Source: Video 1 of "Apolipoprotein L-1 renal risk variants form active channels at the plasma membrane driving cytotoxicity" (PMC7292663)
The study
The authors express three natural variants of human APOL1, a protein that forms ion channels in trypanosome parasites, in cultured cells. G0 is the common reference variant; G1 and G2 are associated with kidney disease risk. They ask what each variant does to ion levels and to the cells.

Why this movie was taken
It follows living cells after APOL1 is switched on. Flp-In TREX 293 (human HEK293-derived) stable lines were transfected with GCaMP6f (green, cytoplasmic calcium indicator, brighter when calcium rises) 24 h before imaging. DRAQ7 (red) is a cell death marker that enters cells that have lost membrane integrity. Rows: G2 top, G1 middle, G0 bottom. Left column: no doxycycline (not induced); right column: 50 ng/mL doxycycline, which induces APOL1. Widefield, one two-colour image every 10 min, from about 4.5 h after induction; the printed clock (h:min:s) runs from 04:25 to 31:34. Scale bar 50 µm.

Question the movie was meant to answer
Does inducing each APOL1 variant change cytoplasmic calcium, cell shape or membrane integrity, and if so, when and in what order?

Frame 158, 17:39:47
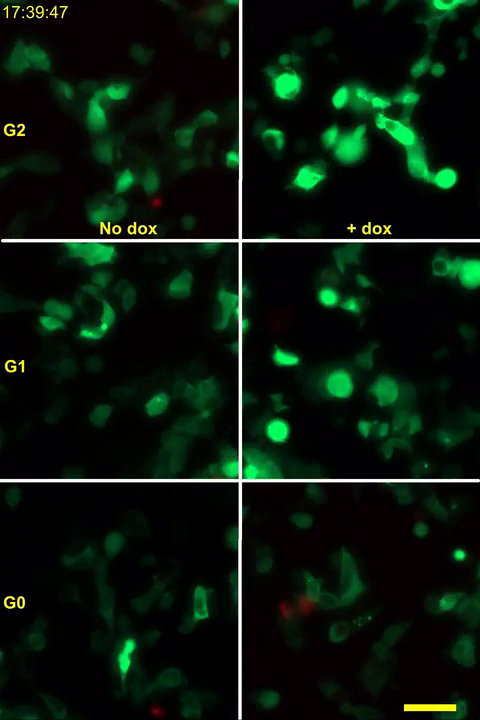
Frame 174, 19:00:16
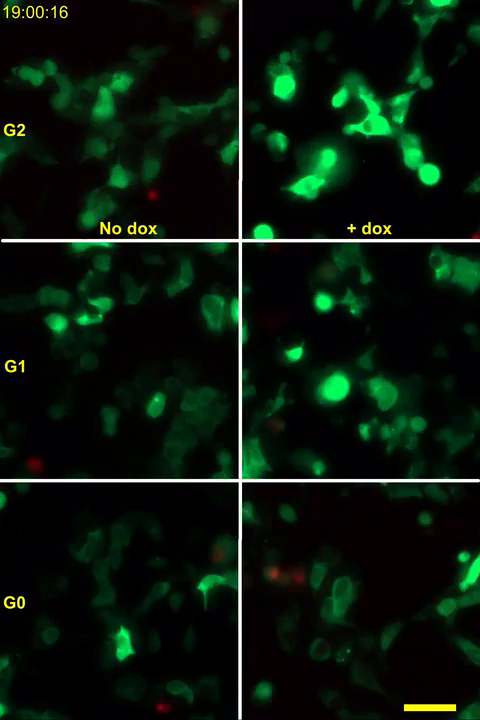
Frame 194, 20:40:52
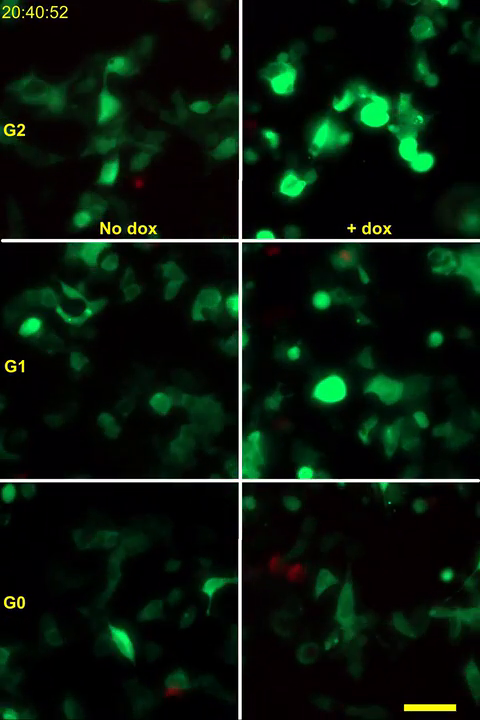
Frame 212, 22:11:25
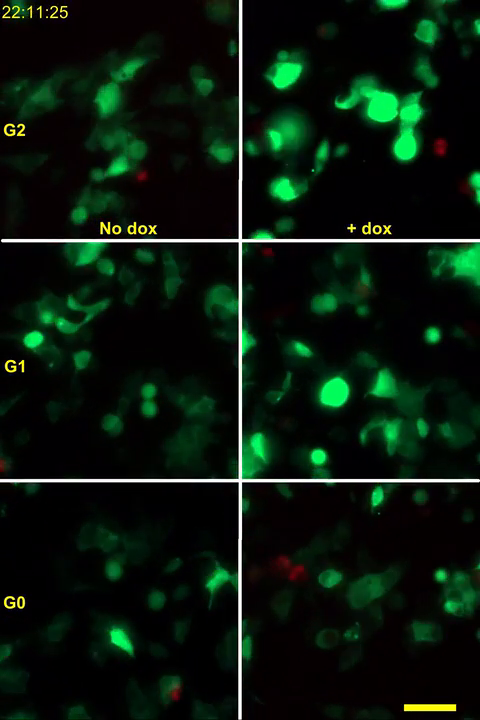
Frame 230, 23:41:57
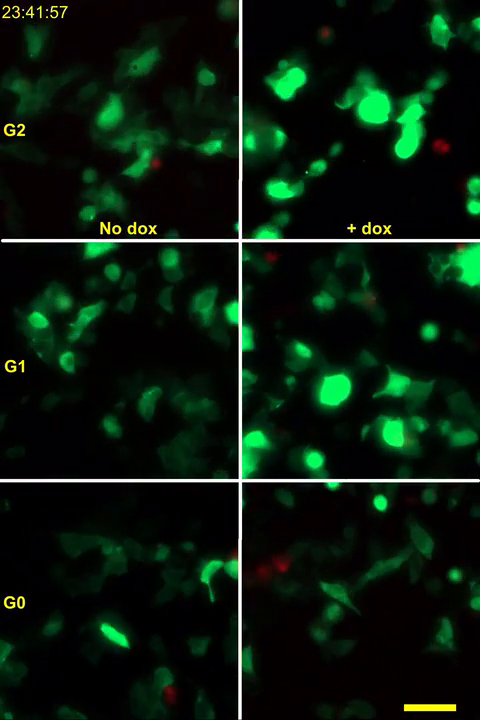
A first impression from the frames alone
Very bright calcium-loaded cell stays sealed for about 14 h while a dimmer neighbour ruptures. Seen: the central G1 cell brightens while still angular, rounds by 17:39 and still excludes DRAQ7 at 31:34. The smaller, dimmer cell flares at about 20:10, then loses GCaMP6f as DRAQ7 appears at about 26:33. Established: sustained high calcium is usually expected to kill cells within hours. Inference: the calcium load and the rupture trigger may be separable, with rupture set by ATP, potassium loss, sodium load or membrane repair. Indicator expression differs between cells, so brightness is not absolute calcium.

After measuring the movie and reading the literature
Calcium-filled swollen cells stay sealed for hours
One human cell making the G1 kidney-risk form of APOL1 stayed swollen, calcium-bright and sealed for about 14 hours while two neighbours burst after about 6; the authors already report this long sealed phase, and the dimmer of the two burst cells had about as large a relative calcium rise as the survivor.

What could not be tested comes first. The movie has no calibrated calcium and no sodium, potassium, ATP or repair signal, so it cannot say what triggers rupture.

The observation is correct. A central G1 cell brightens while angular from about 15 h, is round by 17:39, saturates the display from about frame 190, and shows no DRAQ7 to 31:34. A smaller neighbour flares between frames 186 and 188 and, about 6.4 h later, loses its green as red appears, between frames 262 and 264. Red is visible in another saturated cell, so masking is unlikely.

The contrast is weaker than it looks. The small cell starts dim, so its plateau is a relative rise of about 6.5 to 9. The paper plots what appears to be the central cell with a plateau near 8.5 to 9. Dimmer need not mean less calcium. Of two clear ruptures with DRAQ7 in this field, the other was a saturated round cell that lasted about 6 h. Of 19 saturated objects at the end of the induced G1 and G2 panels, 12 had been bright for over 7 h without red and one with red. That count includes survivors only and merges are possible.

In Video 2, all 10 risk-variant tiles went from bright and swollen to lysis, and none of five G0 tiles rose. Lifetime showed no detectable relation to calcium plateau in seven or nine tiles, with signs that changed with the definition. This is no evidence for independence.

The authors' account fits best: channels admit calcium and sodium, cells swell, and stay sealed for a variable time. They state 12 to 18 h swollen before lysis, with DRAQ7 in only a few cells by 30 h. Their LDH release stays near 7 to 15% at 24 to 28 h. Sealed is not the same as healthy, since their 24 h viability is about 54% for G1 and 18% for G2. Their CHO voltage traces often show late depolarisation on a calcium plateau, which favours a separate trigger; the protective effect of low external calcium speaks against ignoring calcium.

A later HEK study confirms the calcium timing but places its source in the ER, and ferroptosis work shows calcium hours before bursting, delayed by membrane repair. The phenomenon is in the source paper. Only a proper single-cell test of calcium against lifetime is left, and this movie cannot supply it.

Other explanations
1. Calcium load and rupture trigger are separable (the first reader's view). For: in CHO cells depolarisation often rises late on a calcium plateau just before death; no detected relation between plateau and lifetime in Video 2. Against: lowering external calcium reduces death and raising it worsens it; in some of the 21 traces calcium and voltage rise together. About 0.35 in general; untested here.

2. True calcium differs above the indicator's range and sets rupture time. GCaMP6f saturates, so not excluded. About 0.25.

3. DRAQ7 hidden by saturated green in the central cell. Against: red is seen in another saturated cell; lysis empties green, which did not happen. About 0.03.

4. Central object is several cells late on. About 0.2; does not affect sealing of the cell followed.

5. The small cell died of an unrelated cause. Sporadic DRAQ7 occurs in uninduced panels, but the bright, round, abrupt-loss sequence matches the risk-variant phenotype. About 0.1.

Rivals 1, 2 and 5 can coexist with the main explanation.

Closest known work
PMC7292663 (source; passages and figures opened): nearest and decisive. Same movie; reports the 12-18 h swollen phase and rare DRAQ7. Left as new: only that this dim cell's relative rise matches the survivor's, and a small null test of plateau against lifetime.

PMC10904047 (passages opened): T-REx-293 G1 cells; confirms the calcium timing but assigns the source to the ER, with Na import/K efflux upstream; BAPTA reduces death. No single-cell lysis times in the passages read.

PMC8167089 (passages opened): ferroptosis; sustained calcium precedes membrane breakdown by hours and ESCRT-III repair delays bursting. Same order, different pore and cells.

PMC9622947, PMC13345548, PMC8748731 (search abstracts only): repair or survival after membrane pores.

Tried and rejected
- Small cell lower in calcium: not supported by relative rise.
- "Bright survives, dim ruptures": 1 of 2 clear G1 ruptures was a saturated cell.
- Plateau versus lifetime in Video 2, two definitions of lysis: green loss, n=7, Spearman 0.14 and -0.32; red onset, n=9, -0.25 and 0.15; without G2 tile 4, whose onset could not be timed, n=8, -0.21 and 0.17. Signs flip between definitions and F0 of clipped cells is biased, so this is no evidence either way. Red onset can also come from a neighbour: in G2 tile 3 red precedes the green loss by 2.5 h.
- Missed detections: a check missed lysis in 3 tiles; a check missed red in G2 tile 1 (clear by eye).
- DRAQ7 masking: unlikely.
- Halo ring to recover clipped brightness: uninformative.
- Automatic red-event and green-loss detectors also caught text labels and moving cells, so their counts are not death rates. One G2 green loss near (281,137) without red was not resolved.
- Against my "long-lived is common" reading: 1 of 8 long-lived G1 objects carries red, and the last-frame count includes survivors only.

